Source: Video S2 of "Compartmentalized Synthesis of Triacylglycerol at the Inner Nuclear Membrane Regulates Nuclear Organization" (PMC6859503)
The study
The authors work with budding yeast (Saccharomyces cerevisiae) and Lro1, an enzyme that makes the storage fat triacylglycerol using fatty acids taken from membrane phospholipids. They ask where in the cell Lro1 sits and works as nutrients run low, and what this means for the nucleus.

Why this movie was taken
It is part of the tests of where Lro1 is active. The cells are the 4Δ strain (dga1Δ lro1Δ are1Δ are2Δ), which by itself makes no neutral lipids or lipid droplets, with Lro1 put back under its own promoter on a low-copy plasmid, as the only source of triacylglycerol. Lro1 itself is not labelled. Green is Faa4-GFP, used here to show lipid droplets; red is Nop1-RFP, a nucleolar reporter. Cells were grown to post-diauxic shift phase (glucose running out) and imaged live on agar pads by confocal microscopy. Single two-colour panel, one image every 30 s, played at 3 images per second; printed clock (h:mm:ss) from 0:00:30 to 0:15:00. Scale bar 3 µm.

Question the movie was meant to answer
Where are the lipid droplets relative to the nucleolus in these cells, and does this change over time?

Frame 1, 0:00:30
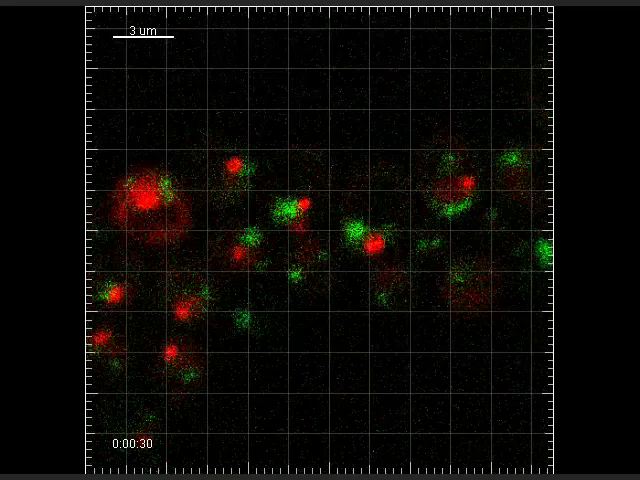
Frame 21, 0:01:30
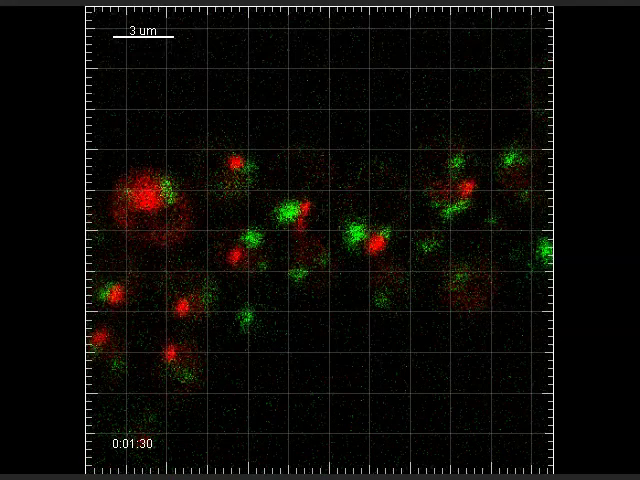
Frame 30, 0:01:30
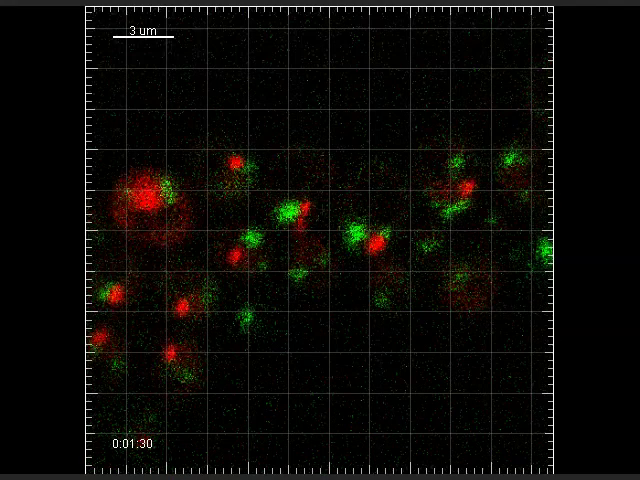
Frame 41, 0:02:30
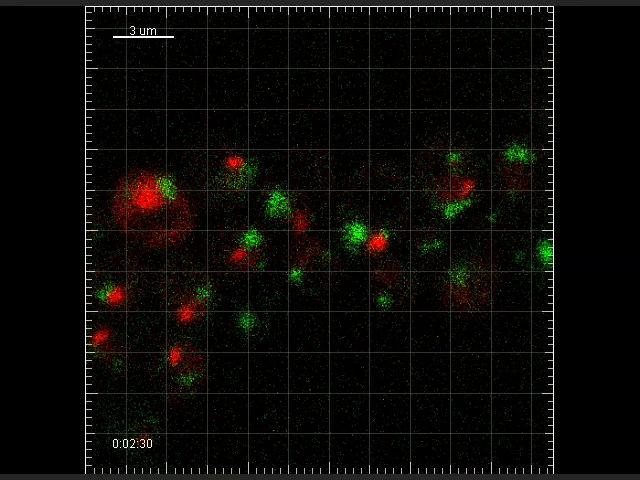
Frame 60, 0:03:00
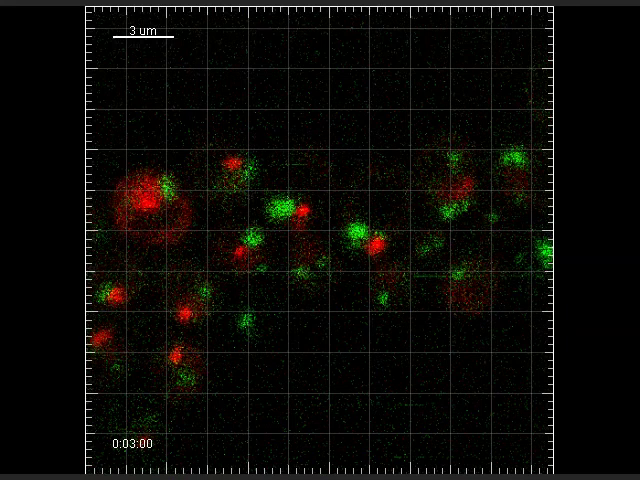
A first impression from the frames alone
A loose Faa4 patch becomes a dense mass that grows over the nucleolus. Seen: at 0:00:30 Nop1 is a compact spot with weak, scattered Faa4 beside and below it. From about 0:09:30 Faa4 is a bright slanting mass, and at 0:10:30-0:11:30 the Nop1 spot lies inside it. From 0:12:30 only a Nop1 rim remains on the outer edge. My earlier measurement put Faa4 here at about double by 0:13:00, while total Faa4 in the field fell slightly. Unlike the reversible changes in other clusters, this one builds over about 10 min and does not reverse. Inference: droplets may be gathering over the nucleolar envelope, growing there, or lying inside the nucleus. A slow turn that brings a droplet-covered face into the plane would look the same and is the simplest reading. Bleaching also makes Nop1 look more covered, but cannot make Faa4 rise.

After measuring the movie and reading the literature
Fat droplets brighten beside a nucleolus, perhaps by turning
In one starving yeast cell the fat-droplet signal beside the nucleolus becomes two to three times brighter over about 13 minutes and partly covers it in the image; because depth was not recorded, this is more likely the cell slowly turning through a thin focal plane than new fat building up, but the movie cannot decide.

The test that would settle this, whole-cell droplet signal in a time-lapse z-stack, cannot be run on this movie. What follows is one cell in what appears to be one optical plane.

In these cells Lro1 is the only source of triacylglycerol, so droplets building up over a nucleolus within minutes would be striking. The brightening is real: Faa4 rises 2.4-fold in a box and 3-fold in a drift-corrected disc, steeply around images 19-22, then stays high. Noise, saturation, drift and repeated frames do not explain it. Faa4 under the Nop1 peak rises from 12 to 95 counts at most, and bleed-through is excluded.

The wording needs narrowing. The mass does not spread: its area and pattern are there from the start. The Nop1 peak moves about 0.26 µm into a nearly stationary Faa4 footprint. Surrounding haze is not used up. Nor is a steady change unique: of 12 other bright clusters 2 rise, 6 fall and 4 are flat, though this is the largest gain.

A slow turn or axial shift of an existing cluster is the likeliest cause, at about 65%, and is an inference. The fixed footprint, a final brightness within the range of other clusters, a neighbour losing over half its signal in 30 s and a flat field total favour it. Video S1 shows that viewing angle alone can hide or reveal the Lro1 punctum behind droplets. Counting every nucleus weakens it: only 2 of 11 others change in both channels together and 1 oppositely; 8 show no clear focal change. The target's own pattern, Faa4 up with Nop1 down, occurs in none of the 11, so a tilt, not plain refocusing, must be assumed. The blur test and field-wide tilt test were indecisive.

Real growth or gathering therefore remains possible at about 30% together. Droplets inside the nucleus are a small possibility: Fig. S3E shows one in cells of this kind, but the paper calls them rare, and no envelope marker was imaged here.

The source paper reports droplets near the nucleolus in this movie and possible mobility in perinuclear ER, with no time course. Outside it, the nearest result is droplet accumulation at the nucleus-vacuole junction on entry to stationary phase. What is left as new is one unexplained brightening in one cell.

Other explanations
1. Real growth or Faa4 recruitment in this cluster (about 15%). For: largest sustained gain, and the Faa4-up/Nop1-down pattern is unmatched in 11 other nuclei. Against: area fixed; no field-wide increase; Fig. 3C's TG rise is over culture densities, not minutes. Missing test: whole-cell droplet volume, catalytically dead Lro1; cannot be run here.
2. Droplets from elsewhere in the cell gathering at the nucleolus (about 15%). For: authors suggest droplets can move in perinuclear ER. Against: visible haze is not depleted. Gathering from other depths is not excluded.
3. Droplets within the nucleus (about 5%). For: Fig. S3E shows an intranuclear droplet in 4Δ + wild-type Lro1 at PDS, closely matching this strain and phase; Nop1 spot lies within Faa4 for some images. Against: the text calls such droplets rare; the whole cluster, about 2 µm, would have to be inside; no envelope marker, so untested.
4. Bleaching, drift, saturation, bleed-through or repeated frames as sole cause of the Faa4 rise: excluded. Bleaching explains much of the Nop1 loss, but the region-wide loss exceeds the field.

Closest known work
Nearest: PMC6859503 (source, opened). Same cells and phase; 86% of cells have a droplet close to the Lro1 punctum; rare intranuclear droplets (Fig. S3E). Differs: static, no minute-scale change. Left as new: only the 13-min brightening and image overlap in one cell, cause untested.
PMC5748981 (passages read): droplets accumulate at the nucleus-vacuole junction on entry to stationary phase, dependent on Ldo16. Similar gathering at one envelope site; scored as populations, no nucleolar marker in the passages read.
PMC4988446 (passages read): same laboratory; droplet location during starvation; no such event found.
PMC6371920 (passages read): inner nuclear membrane can make nuclear droplets; no nucleolus-covering time-lapse in the passages read.
PMC9105094 (passages read): nuclear droplets under replication stress; different condition.
PMC11790888 (passages read): later Lro1 work; time-lapse of ER sheets; notes the need to allow for 3D nuclear shape when scoring nucleolar association.

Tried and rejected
- Blurring the late image to reproduce the early one: R² 0.70 at sigma 4 px against 0.67 at 1 px; does not discriminate.
- Field-wide focus trend: rho=-0.39, p=0.07 in x; p=0.64 in y; not established.
- Focal change as a general event: only 2 of 11 other nuclei change in both channels together, 1 oppositely, 8 neither; my first, hand-picked examples overstated it.
- Red bleed-through from green: rejected.
- Excess Nop1 loss as sign of covering: not seen in the tracked spot, but seen in the wider region; unresolved.
- Depletion of surrounding haze: not found.
- Video S1 as a repeat: no time axis.

